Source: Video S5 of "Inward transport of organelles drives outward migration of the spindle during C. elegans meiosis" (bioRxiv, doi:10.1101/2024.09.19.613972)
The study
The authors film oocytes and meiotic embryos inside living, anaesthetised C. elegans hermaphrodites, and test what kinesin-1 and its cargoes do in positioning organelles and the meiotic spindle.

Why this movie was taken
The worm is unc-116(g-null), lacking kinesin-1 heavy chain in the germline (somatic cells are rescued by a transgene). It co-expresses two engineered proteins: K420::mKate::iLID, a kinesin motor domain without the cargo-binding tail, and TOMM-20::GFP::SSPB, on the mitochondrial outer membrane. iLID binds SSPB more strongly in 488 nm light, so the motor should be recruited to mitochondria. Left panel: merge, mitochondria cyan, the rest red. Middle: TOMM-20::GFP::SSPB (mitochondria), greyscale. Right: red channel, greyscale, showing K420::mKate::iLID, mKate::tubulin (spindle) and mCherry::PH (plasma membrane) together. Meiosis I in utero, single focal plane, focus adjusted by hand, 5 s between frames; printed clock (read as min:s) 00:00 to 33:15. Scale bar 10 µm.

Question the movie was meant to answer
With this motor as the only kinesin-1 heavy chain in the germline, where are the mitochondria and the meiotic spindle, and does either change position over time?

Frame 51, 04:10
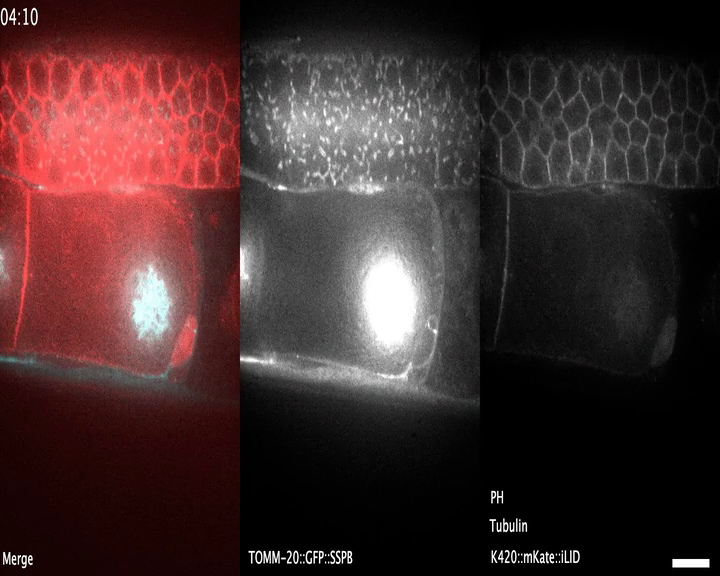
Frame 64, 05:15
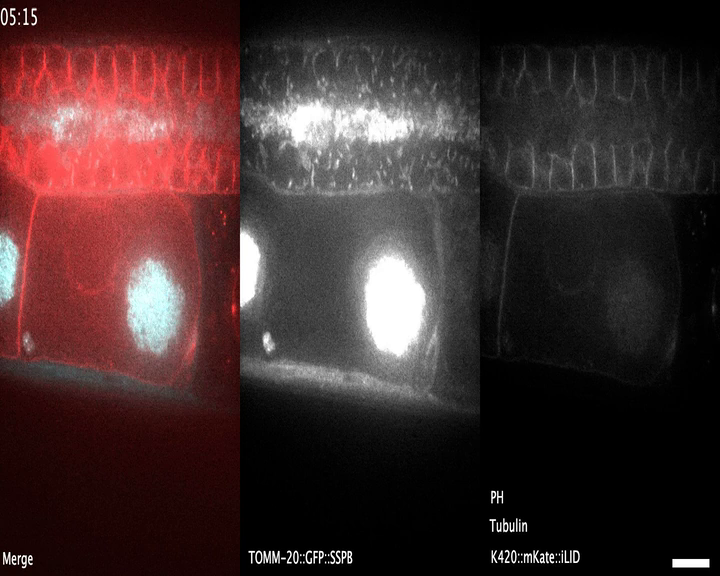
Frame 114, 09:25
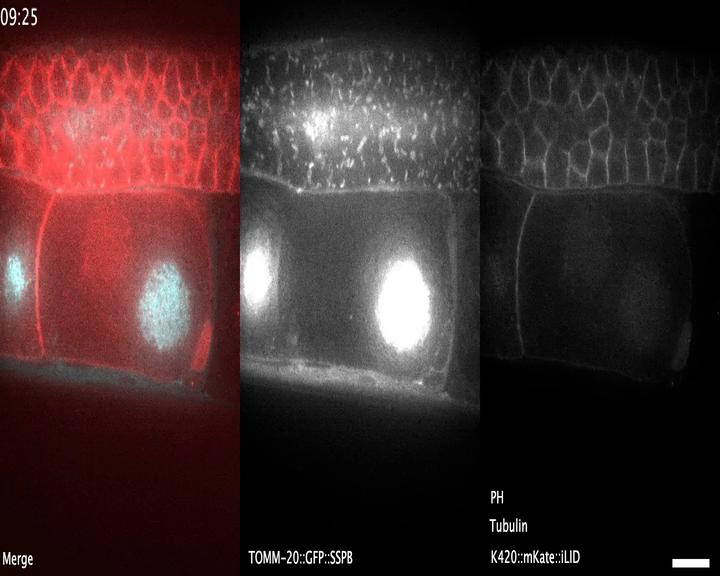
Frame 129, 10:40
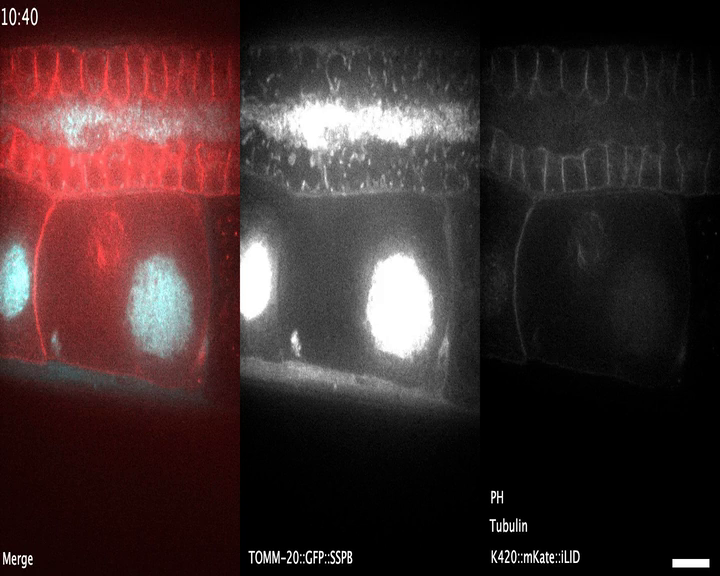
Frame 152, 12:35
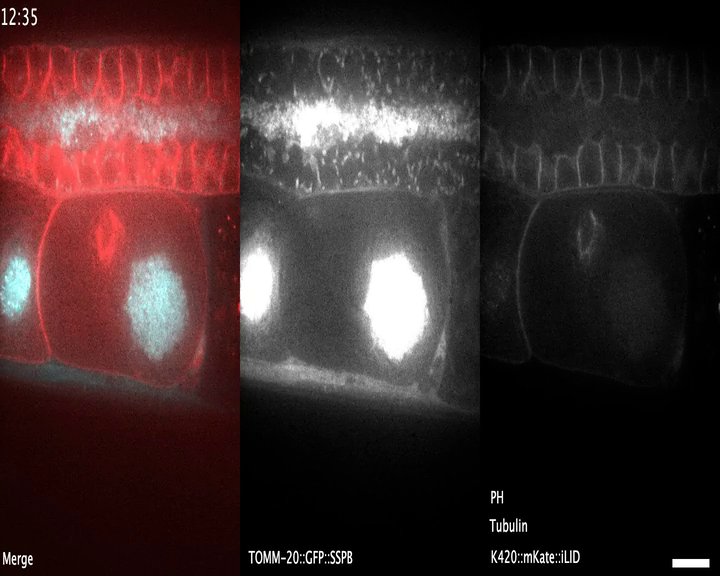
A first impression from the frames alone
The spindle may inherit a peripheral position from the nucleus instead of being pushed out at metaphase. Seen: the germinal vesicle lies beside the off-centre TOMM-20 mass, not inside it. After breakdown the tubulin/motor patch has its edge about 2 µm from the membrane facing the germ cells (09:25), and the cage forms about 3 µm from it (10:40-12:35). This is before ovulation, when cytoplasmic packing is normally thought to push the spindle outward. Inference: early mitochondrial packing could exclude the nucleus from the cell middle, so much of the apparent rescue may be set before breakdown. The usual migration of the oocyte nucleus is an alternative.

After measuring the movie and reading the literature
Spindle position not explained by earlier nuclear position
In this one worm egg the nucleus does sit about 2 µm from the cell edge before it breaks down and the spindle forms there, but the paper itself raised and plotted this possibility, and in its small samples nuclei equally near the edge gave central spindles unless mitochondria were packed into a ball.

Two decisive tests could not be run from these files: 3D distance from nucleus to cell edge, and packing started before versus after nuclear breakdown. What follows concerns one filmed oocyte and the small samples in the paper's plot.

A worm oocyte's spindle forms where its nucleus was. If the nucleus is already near the cell edge, a spindle later found there need not have been pushed. The first reader suggested that this explains much of the rescue when a tailless kinesin packs mitochondria into a ball.

The observation holds in 1 of 1 oocyte. After correcting strongly non-square pixels, the nucleus lies beside the ball, about 2 µm from the membrane facing the germ cells; the tubulin-filled volume at 09:25 is about 2 µm away and the cage about 2.5 µm. These are single-plane readings by eye. The nucleus is there from frame 1, so displacement is never seen.

The inference is not supported as the main cause. In this cell the gap widens to 3-4 µm after ovulation and then closes to about 1 µm, although reshaping or refocusing could contribute. In Videos S3 and S4, single-expressing nulls without packing, nuclei lie about 3 and 4 µm away and 2 of 2 spindles stay central. Those nuclei are farther out than here, which by itself favours the first reader.

The source paper raises exactly this possibility and rejects it. Its Fig. S3J plots nuclear distance at breakdown against later spindle position. Reading points off the plot, nuclei within about 2.4 µm of the cortex gave cortical spindles in 3 of 3 nulls with packed mitochondria but 0 of 7 other nulls (p about 0.008, chosen after seeing the plot). With packing, 7 of 7 nuclei more than 3 µm away also gave cortical spindles. So near nuclei were neither sufficient nor needed in these cells. Double-expressing null nuclei average 4.2 µm, against 3.9 and 5.7 in the single-expressing nulls (p=0.65).

Against this reading: pooling both double-expressing strains gives 3.5 versus 4.8 µm (p=0.21), toward nearer nuclei with packing. Ten and twelve cells cannot exclude a modest contribution. That the mitochondrial ball drives the late movement is the authors' inference and is untested here.

The light-timing experiment would not work in this strain, since mitochondria were packed before illumination in 22 of 22 worms. A later preprint also describes spindle migration from both cortical and unmigrated nuclei. The observation is real; the idea, and the data against it as the main cause, are already in the paper.

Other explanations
1. First reader's idea: early packing excludes the nucleus from the middle and so sets most of the rescue. For: packing before illumination in 22/22 worms (Fig. S4); the nucleus lies beside the ball and near one membrane here (1 of 1), nearer than in S3 and S4. Against: 7 of 7 double-null nuclei >3 µm away still gave cortical spindles and 7 of 7 near nuclei in other nulls gave central ones (read from S3J); the gap here widens after ovulation. ~7% as the main cause.
2. Partial contribution: packing biases the nucleus and shortens the spindle's route. For: pooled double nulls 3.5 µm versus single nulls 4.8 µm. Against: p=0.21, low power. ~25%; compatible with the best explanation.
3. Nuclear migration restored directly by K420. For: wild-type migration is reported to be kinesin-dependent (text). Against: K420-only null nuclei average ~5.7 µm; double null is farther than control. ~5%.
4. Measurement artefact: anisotropic pixels and single plane. The anisotropy is real, but corrected gaps agree with the reader's ~2 and ~3 µm. A single plane cannot give the nearest 3D cortex. ~5% that the peripheral position is illusory. The late widening could also be reshaping or a focus change.

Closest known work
Nearest: the source preprint 10.1101/2024.09.19.613972 (opened): same hypothesis, strain and measurement; concludes spindle rescue is independent of nuclear position. Left as new: only the re-reading of S3J (matched near/far nuclei, direct double-versus-single comparison) and the gap over time in one movie. PMC13692239, a later preprint with F. J. McNally as author (passages opened): nucleus often migrates to the cortex by a kinesin-dependent process, spindle migration still occurs when the nucleus is cortical, goes farther when it has not migrated, and the nucleus is not perfectly centred even after kinesin depletion; differs in testing organelle volume, not optogenetic packing. PMC2823969 (McNally 2010) and PMC2171918 (Yang 2005): tried, not in the open collection, known only through citations. PMC12475937 (abstract only): central spindles in the kinesin null; about spindle size.

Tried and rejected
Column intensity profiles for automatic nucleus and membrane edges: a strong gradient from the bright germ cells hid the nuclear upper edge, so background-normalised, rectified averages were read by eye. The same kind of profile does find the visible nucleus in S3. Looked for movement of the nucleus before NEBD: none evident beyond focus changes. Non-square pixels as the cause of the closeness: rejected after correction. PMC12080777, a guess at the published version, was an unrelated paper and was not used.

